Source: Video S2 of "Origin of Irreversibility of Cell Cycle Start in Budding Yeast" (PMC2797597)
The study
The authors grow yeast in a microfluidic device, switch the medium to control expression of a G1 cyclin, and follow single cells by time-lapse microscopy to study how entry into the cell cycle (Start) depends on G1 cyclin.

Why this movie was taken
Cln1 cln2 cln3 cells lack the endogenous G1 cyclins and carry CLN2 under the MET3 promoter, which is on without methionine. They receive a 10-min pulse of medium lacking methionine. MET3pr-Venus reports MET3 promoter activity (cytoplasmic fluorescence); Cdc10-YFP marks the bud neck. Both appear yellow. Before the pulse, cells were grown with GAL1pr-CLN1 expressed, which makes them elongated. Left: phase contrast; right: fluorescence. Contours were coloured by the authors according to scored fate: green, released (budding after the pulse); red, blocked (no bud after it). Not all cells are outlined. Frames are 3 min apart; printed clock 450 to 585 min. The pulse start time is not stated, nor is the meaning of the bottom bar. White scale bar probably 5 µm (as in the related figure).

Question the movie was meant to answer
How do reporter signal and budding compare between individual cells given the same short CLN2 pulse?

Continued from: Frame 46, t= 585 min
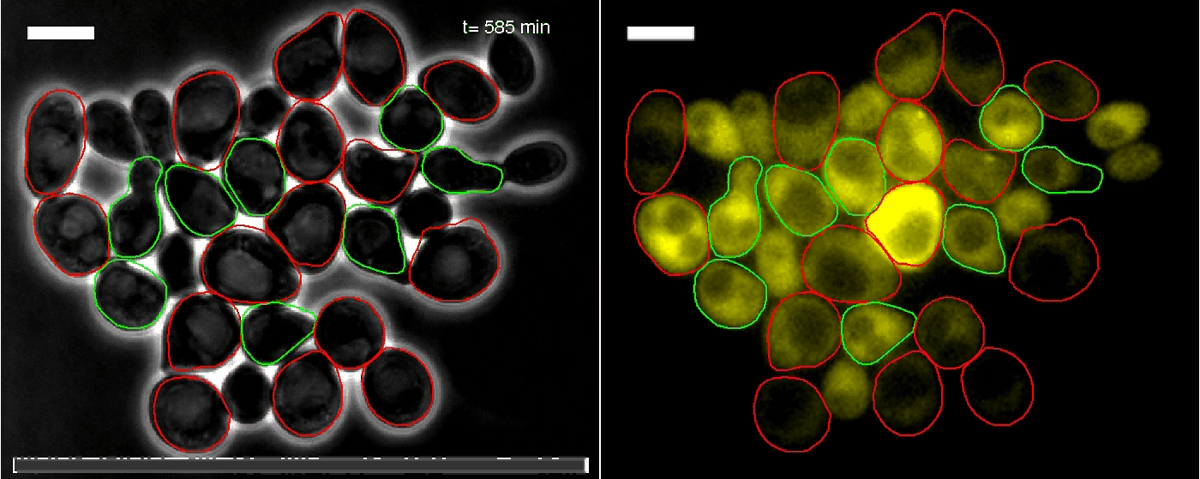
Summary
Budding yeast pass Start when Cln–Cdc28 activity triggers the G1/S program, septin assembly and budding. Without their own G1 cyclins, these cells depend on CLN2 from the MET3 promoter. From 450 to 474 min they grow in G1, unbudded or nearly so, with uneven Venus. Cdc10 first gathers at the cortex of two released cells by 474 min, and by 492 min all eight have a septin site. Venus starts rising from 474–483 min in released cells, and from 477–498 min or hardly at all in blocked ones. By 510 min all released cells appear to carry growing buds. Necks then lose Cdc10 in turn: five between 519 and about 528 min, two at 537 min, the right-hand tapered cell's at 570 min. Some daughters appear to separate, so division is probably finishing. From about 516 to 531 min most measured released mothers dim, probably by sharing Venus with their buds, while many blocked cells hold or gain. No second buds appear by 585 min, consistent with renewed cyclin starvation. Blocked cells nearly double in projected area (about 1.9-fold) but never bud.

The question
The same pulse splits the colony: eight outlined cells bud and sixteen do not. Reporter signal before the response says little about fate: at 450–456 min a released cell is brighter than a blocked one in about two thirds of pairs, and the sizes overlap. After the pulse the relation is strong: at 507–510 min the released cell is brighter in about nine pairs of ten, with medians of 144 against 40 grey levels. It is still not a rule. The brightest cell is blocked, two other bright blocked cells lie within the released range, and the right-hand tapered cell commits while dimmer than all three. Earlier work found that a 20-min induction released all such cells (PMC2194624), so 10 min probably sits near the limit, where modest differences in induction matter. The movie therefore answers largely: strong induction favours budding, but the levels overlap. One colony of 24 cells cannot give a threshold or probability, and Venus is not Cln2.

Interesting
1. The brightest cell stays blocked to 585 min. Its Venus rises from 477 min, as early as in released cells, and it is not small, so late induction or small size is unlikely. It may hold more Whi5 or degrade Cln2 faster. The observation is firm, the cause unknown. Imaging tagged Cln2 and Whi5 together in such cells, or varying WHI5 dose, would separate these.

2. Seven released cells hold septin at the neck for about 45–54 min, so the order of Cdc10 arrival largely sets the order of loss. The right-hand tapered cell takes about 80 min. It is the dimmest released cell, so a weak Cln2 input or a slowly growing bud may delay its mitosis; in earlier work small cells forced to bud lengthened the budded period (PMC2194624). I am fairly sure of the times, less of the cause. A mitotic spindle marker would show which interval is stretched.

3. The long-necked and right-hand tapered cells bud from their narrow ends, while two other tapered cells place Cdc10 elsewhere. Inherited landmarks may choose the site rather than shape. The sites are fairly clear; the explanation is a guess. Bud-scar staining, and the same pulse in cells lacking Rsr1, which links landmarks to Cdc42, would test it.

